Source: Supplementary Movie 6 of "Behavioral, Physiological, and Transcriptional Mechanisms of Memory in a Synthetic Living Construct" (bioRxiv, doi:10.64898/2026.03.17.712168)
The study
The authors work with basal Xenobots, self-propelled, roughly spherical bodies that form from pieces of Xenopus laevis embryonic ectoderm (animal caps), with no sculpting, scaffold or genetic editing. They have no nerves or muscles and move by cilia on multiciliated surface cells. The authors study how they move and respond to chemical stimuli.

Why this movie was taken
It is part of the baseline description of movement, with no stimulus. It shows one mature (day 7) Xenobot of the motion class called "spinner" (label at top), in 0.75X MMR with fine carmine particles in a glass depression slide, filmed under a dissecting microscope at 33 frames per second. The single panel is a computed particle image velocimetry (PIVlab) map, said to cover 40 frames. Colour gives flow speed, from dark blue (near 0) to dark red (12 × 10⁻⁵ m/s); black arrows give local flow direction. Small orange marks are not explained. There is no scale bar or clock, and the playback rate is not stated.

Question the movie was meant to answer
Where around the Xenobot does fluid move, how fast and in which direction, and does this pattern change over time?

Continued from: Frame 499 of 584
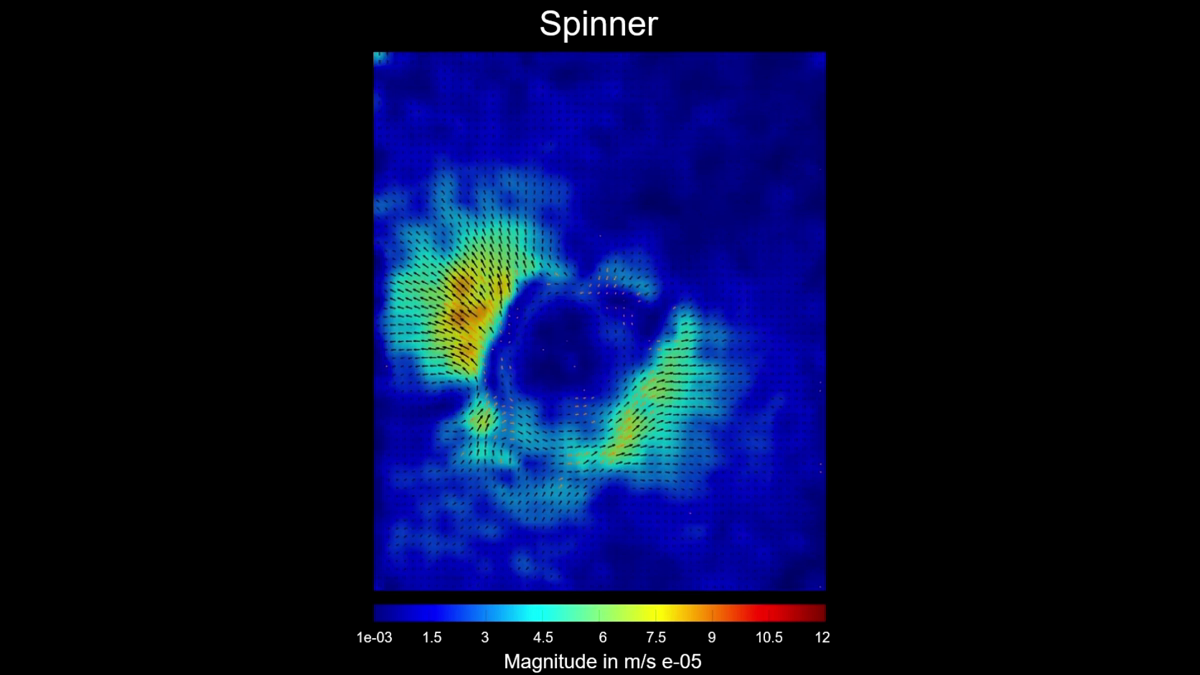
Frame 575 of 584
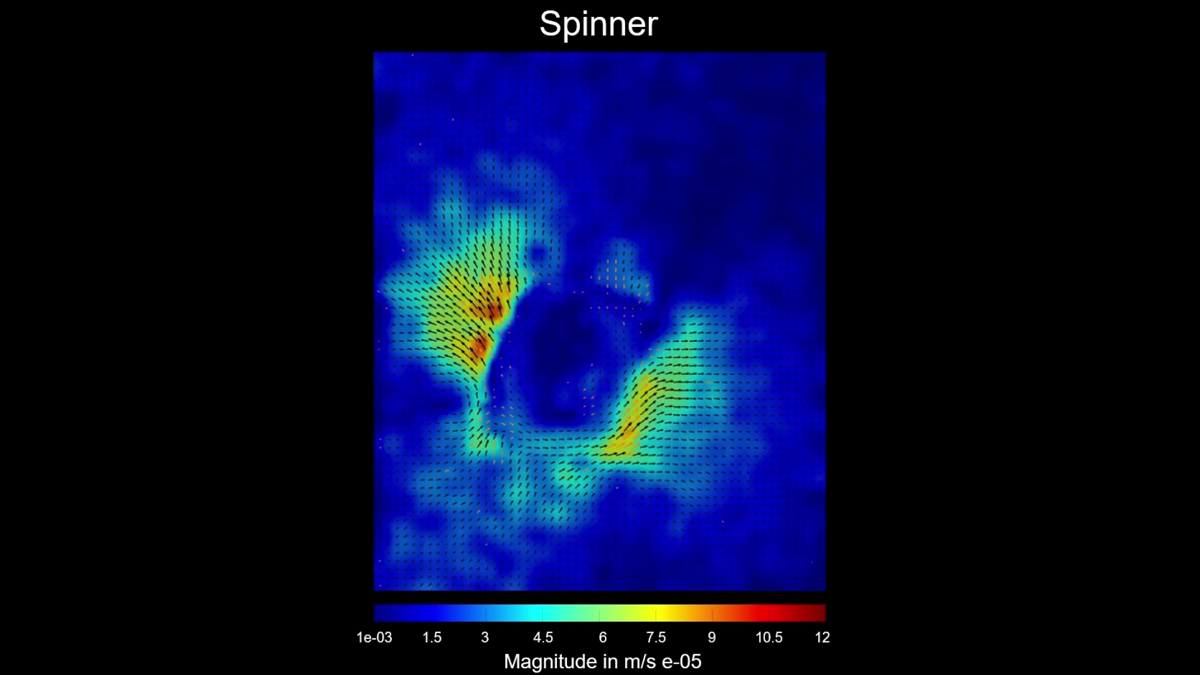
The Xenobot ends with the same two outlets and two intakes, carried about 14-15° counterclockwise round the body since the first map. The 39 maps span about 1.2 s if they are consecutive, so it turns roughly 13° per second, or once in a little under half a minute. A layout that keeps its form while turning fits fixed multiciliated cells with fixed beat axes, while strength fluctuates. The main jet stays broken up at first, then regains a core above 105 µm/s in some of the next four maps; I dismissed its recovery too readily. The core shifts back and forth along the flank, now splitting in two, as beat timing or tracking could produce.

The opposite outflow reaches about 85-90 µm/s, and water near the junction now runs along the margin into it. The two marginal streams leave the junction in opposite senses, so their torques should partly cancel. The body turns against the stream feeding the stronger jet, the sense its reaction would give, so that flank probably supplies the excess torque, though cilia outside this plane may contribute.

The inner ring becomes nearly complete, then fades over much of the margin while both outlets stay strong. Its vectors keep the counterclockwise sense, again favouring intermittent tracking of a steadily turning body.

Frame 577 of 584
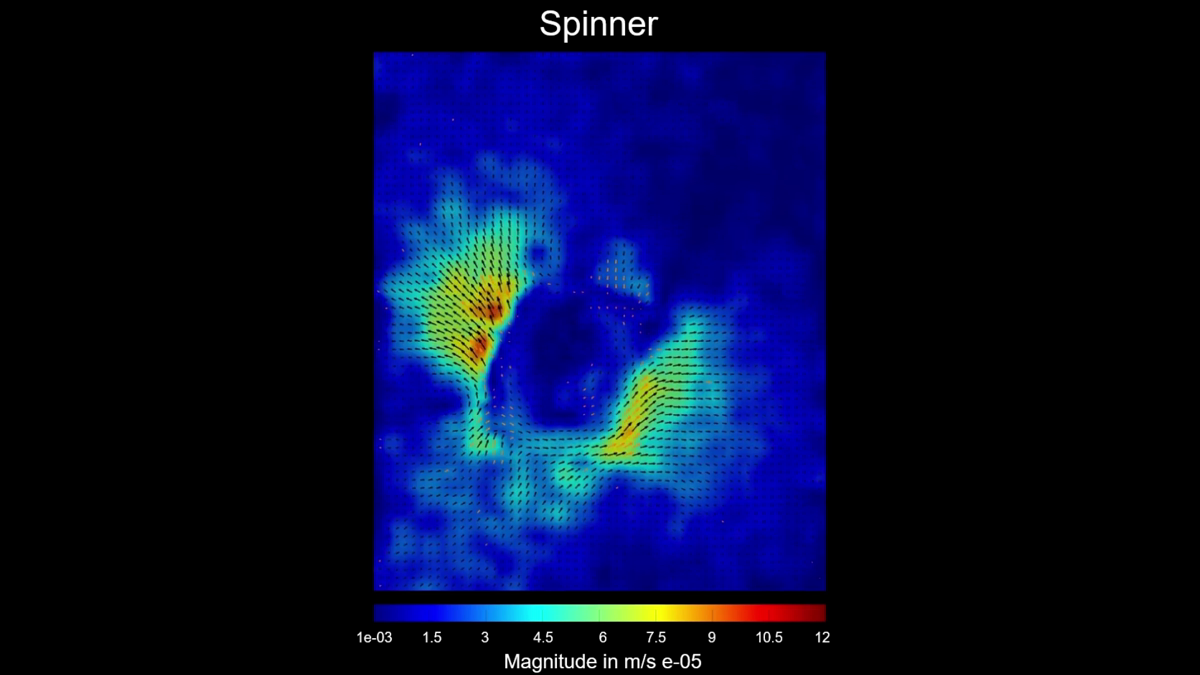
The Xenobot shows no new activity here: the two outlets, both intakes and the split core of the main jet are identical because the same velocimetry map is still being displayed. The unchanged flow therefore cannot be counted as further evidence of steady ciliary beating, nor as a sign that the body has stopped turning.

The evidence still rests on the separate maps before this one. They support a pumping layout that keeps its form, turns slowly counterclockwise with the body, and fluctuates in local speed, as expected if multiciliated cells keep their positions and beat axes over about a second. Whether the fluctuations come from the cilia or from particle tracking, and how the forces add up to the observed spin, remains open.

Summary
This Xenobot moves water with multiciliated surface cells; without nerves or muscles, its motion should depend on where those cells sit and which way their cilia beat. The drive looks patchy. From frame 1 to the end, one flank expels a fan-shaped jet, usually peaking at 90-120 µm/s, while the opposite flank drives a slower outflow, mostly peaking at 70-90 µm/s. Water enters at a junction between them and at a smaller intake across the body. Speeds fluctuate within this layout: the jet weakens around frames 430-455, recovers by 497, breaks up at 499 and regains its core by 575. The layout keeps its form but turns as a unit, about 14-15° counterclockwise over the 39 maps. Just inside the outline, a ring of 20-35 µm/s motion runs in the same sense, even beside the jet where the water outside runs the other way, so it probably reports the body surface. If the maps are consecutive at 33 per second, all this spans about 1.2 s, a spin of roughly 13° per second. A companion brightfield recording, apparently of the same Xenobot, shows it turning the same way at a similar 0.36-0.4° per frame. Cilia are not resolved.

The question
Largely answered in this plane. Fluid moves fastest outward from one flank (up to about 120 µm/s) and more slowly along and off the opposite flank. It approaches at the junction (about 25-45 µm/s further out, up to 75-80 µm/s at the margin beside the jet) and at the small intake (about 35-55 µm/s). Frames 1, 139, 289, 415 and 575 show this layout persisting while it turns by about 0, 4, 7, 10 and 14° and its peaks change strength. The pattern is therefore nearly fixed relative to the turning body, with fluctuating local speed. The movie cannot separate ciliary changes from tracking noise, show flow outside the plane, or test stability over a full spin, of which it covers only about 4%.

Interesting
First, the two outlets look stronger than the two intakes, so water probably also enters from above or below the plane. Confidence is moderate; integrating flux around the body and mapping flow in three dimensions would test it.

Second, the marginal streams leave the junction in opposite senses, so their torques should partly cancel. The body turns against the stream feeding the stronger jet and in the same sense as the weaker one, so spinning probably reflects the excess push on the jet's flank, perhaps with cilia outside this plane. Confidence is low to moderate. Mapping multiciliated cells and beat axes by acetylated tubulin and basal body staining in the same Xenobot, then predicting its torque, would test it.

Third, the outlets turn smoothly with the body while their peaks wander, which could reflect uncoordinated beat phases among neighbouring cells. Confidence is low, because sampling near the beat rate and noise could mimic this. High-speed ciliary imaging with dense tracer beads would distinguish them, and a longer recording with marked surface cells would show whether the outlets keep to the same cells through a full turn.

